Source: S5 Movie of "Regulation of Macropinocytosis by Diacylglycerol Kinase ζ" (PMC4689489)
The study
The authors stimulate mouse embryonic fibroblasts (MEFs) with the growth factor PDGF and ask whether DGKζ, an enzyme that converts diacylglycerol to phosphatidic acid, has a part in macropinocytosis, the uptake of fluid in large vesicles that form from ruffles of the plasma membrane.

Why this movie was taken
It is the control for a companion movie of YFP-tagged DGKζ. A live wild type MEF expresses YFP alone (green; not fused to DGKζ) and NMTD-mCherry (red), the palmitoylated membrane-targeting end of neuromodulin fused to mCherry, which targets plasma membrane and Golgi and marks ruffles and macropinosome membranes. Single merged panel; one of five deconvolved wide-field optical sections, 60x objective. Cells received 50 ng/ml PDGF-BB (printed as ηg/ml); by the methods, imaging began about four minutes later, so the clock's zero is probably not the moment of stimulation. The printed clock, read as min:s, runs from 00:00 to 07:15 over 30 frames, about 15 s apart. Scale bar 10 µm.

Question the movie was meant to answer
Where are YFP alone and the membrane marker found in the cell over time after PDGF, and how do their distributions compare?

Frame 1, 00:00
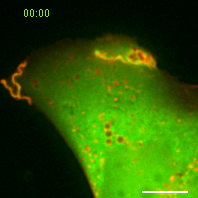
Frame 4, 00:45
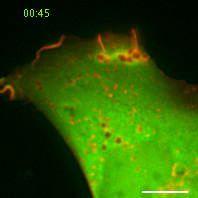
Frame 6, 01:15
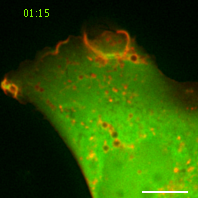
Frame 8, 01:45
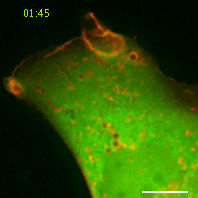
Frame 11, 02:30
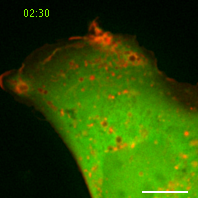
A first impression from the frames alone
The large circular ruffle closes around a patch of lamella that was already distinct before its walls rose. Seen: at 00:00-00:15 the lamella ahead of the front ruffle is a low dome, more YFP-rich than the margin beside it, with a few small NMTD puncta or rings. From 00:30-00:45 two straight folds rise nearly at right angles to the old ruffle and bracket this dome. They bend together by 01:45, with puncta still inside. Known: in other macropinocytic cells, cups can form around signalling patches rich in PIP3 or active Ras, with actin at the patch edge. Inference: the ruffle may have served as the cup's base while a pre-existing patch set where the side walls rose. This would be assembly from a base plus two walls, rather than one sheet curling over. Two independent folds meeting by chance remains possible.

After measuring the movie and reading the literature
Two folds join an older ruffle into a ring
In one growth-factor-treated mouse cell, two membrane folds rose beside a bulge of the cell edge and joined an older ruffle to form a ring; the bulge was already brighter beforehand, but no sharp patch was seen and the movie cannot test whether signals placed the folds.

Two things must be said first. The movie carries no signalling or actin sensor and shows one optical plane, so whether a signalling patch placed the folds cannot be tested. And a step fit cannot prove that no boundary existed: on the real profiles, added steps of 20% were missed, and 40% was at best marginal.

After PDGF, fibroblasts raise membrane ruffles, some of which close into rings that trap fluid. In this one event, an old ruffle is present at 00:00-00:15, a left fold appears at 00:30, and two folds stand about 7.5 um apart at 00:45. By 01:00-01:15 the left fold and old ruffle are one curve. The ring is almost closed at 01:45 and collapses by 02:30. So the base and two walls are seen, though it is unclear whether the right wall grew from the base.

The enclosed dome was indeed brighter beforehand, about 1.5 times in YFP and 1.7-1.9 times in the membrane marker at matched depth. It is therefore not YFP-specific; thicker or folded lamella would explain it (inference). Most of the YFP rise is spread over about 6 um outside the left wall site, and YFP changes only x0.88-1.13 across the site itself. The walls then move about 3 um each, left outward and right inward, so the first dome is not what the ring finally encloses. Puncta look no denser in the dome, but counts are 4-6.

Some results go the other way. The marker rises x1.09-1.22 across the left wall site and up to x1.43 just inside it in frame 1. The marker excess partly outlasts the ruffle, while the YFP excess is gone by frame 20. A modest membrane edge is thus not excluded.

The simplest account is the paper's own sequence, irregular to C-shaped to circular ruffle. Fig 4F shows this cell with both walls, without comment on them. Two rings followed in S2 form as ruffles meet or curl, and one cup in S4 curls from edge ruffles. S1 is too coarse to tell. A second cup in the main movie closes from a single crescent, so two side walls occur in 1 of 2 cups here.

Collision of neighbouring ruffles is known in macrophages, and patch templates in Dictyostelium. What is left is one fibroblast example of folds flanking a bulge that was already brighter. Shape, thickness, chance and signalling all remain possible reasons for their position.

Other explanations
1) A signalling patch placed the walls. For: shown in Dictyostelium; walls flank the bulge; marker rises near the left wall site. Against: no visible YFP edge, walls move about 3 um each. Neither observation tests signalling. About 0.15.
2) Margin shape or thickness guided the folds. For: YFP levels off just outside the left wall site and the margin corner lies near the right wall (x about 136). Against: n=1; the left shoulder is also the end of the ruffle. About 0.3 as a contributor, compatible with the best explanation.
3) Separate folds meeting by chance. For: collisions of adjacent ruffles are the majority route in macrophages. Against: near-synchronous onset, continuity with one base ruffle on the left. About 0.25, compatible with the best explanation.
4) Out-of-focus light from the bright ruffle makes the dome look bright. For: wide field; YFP excess fades as the ruffle goes. Against: haze outside the margin is only slightly higher beside the dome than beside the flank (6.7 against 5.1, frame 1), and the marker excess partly stays. About 0.2 as the main cause of the brightness.

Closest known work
Nearest opened: PMC8355319 (passages): macrophage lattice light-sheet, most macropinosomes form by nonspecific collision of adjacent PI3K-rich ruffles, with PI3K activity at the earliest ruffle extension. Same: folds meeting to make a compartment. Differs: macrophages, 3D, sensor. Left as new: only one fibroblast example in which the folds flank a bulge already brighter before they rose.
PMC4689489 (opened, source): same cell, ruffle to C-shape to ring; no patch.
PMC5154761 (opened, passages): Dictyostelium cups on PIP3/Ras/Rac patches; says macrophage cups often evolve from linear ruffles. Differs: organism, sensors.
PMC7614961 and PMC5481797 (not opened; abstracts): PIP3 domains expanding from small origins; circular ruffles as actin fronts.

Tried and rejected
Specific YFP enrichment of the dome: rejected, marker rises as much or more. Step-fit proof that no boundary exists: withdrawn, since added steps of 20% (both colours) and 40% (YFP) were not preferred on the real profiles; direct windows used instead. Extra puncta: none seen, counts too small to exclude. Full return of dome to flank level after the ruffle: true for YFP by frame 20, not for marker. S4 as a patch test: too weak. S1: rings not resolvable. Right-hand flank: not usable, margin and vesicle cluster lie there. Bleaching or saturation as a cause of the folds: rejected.

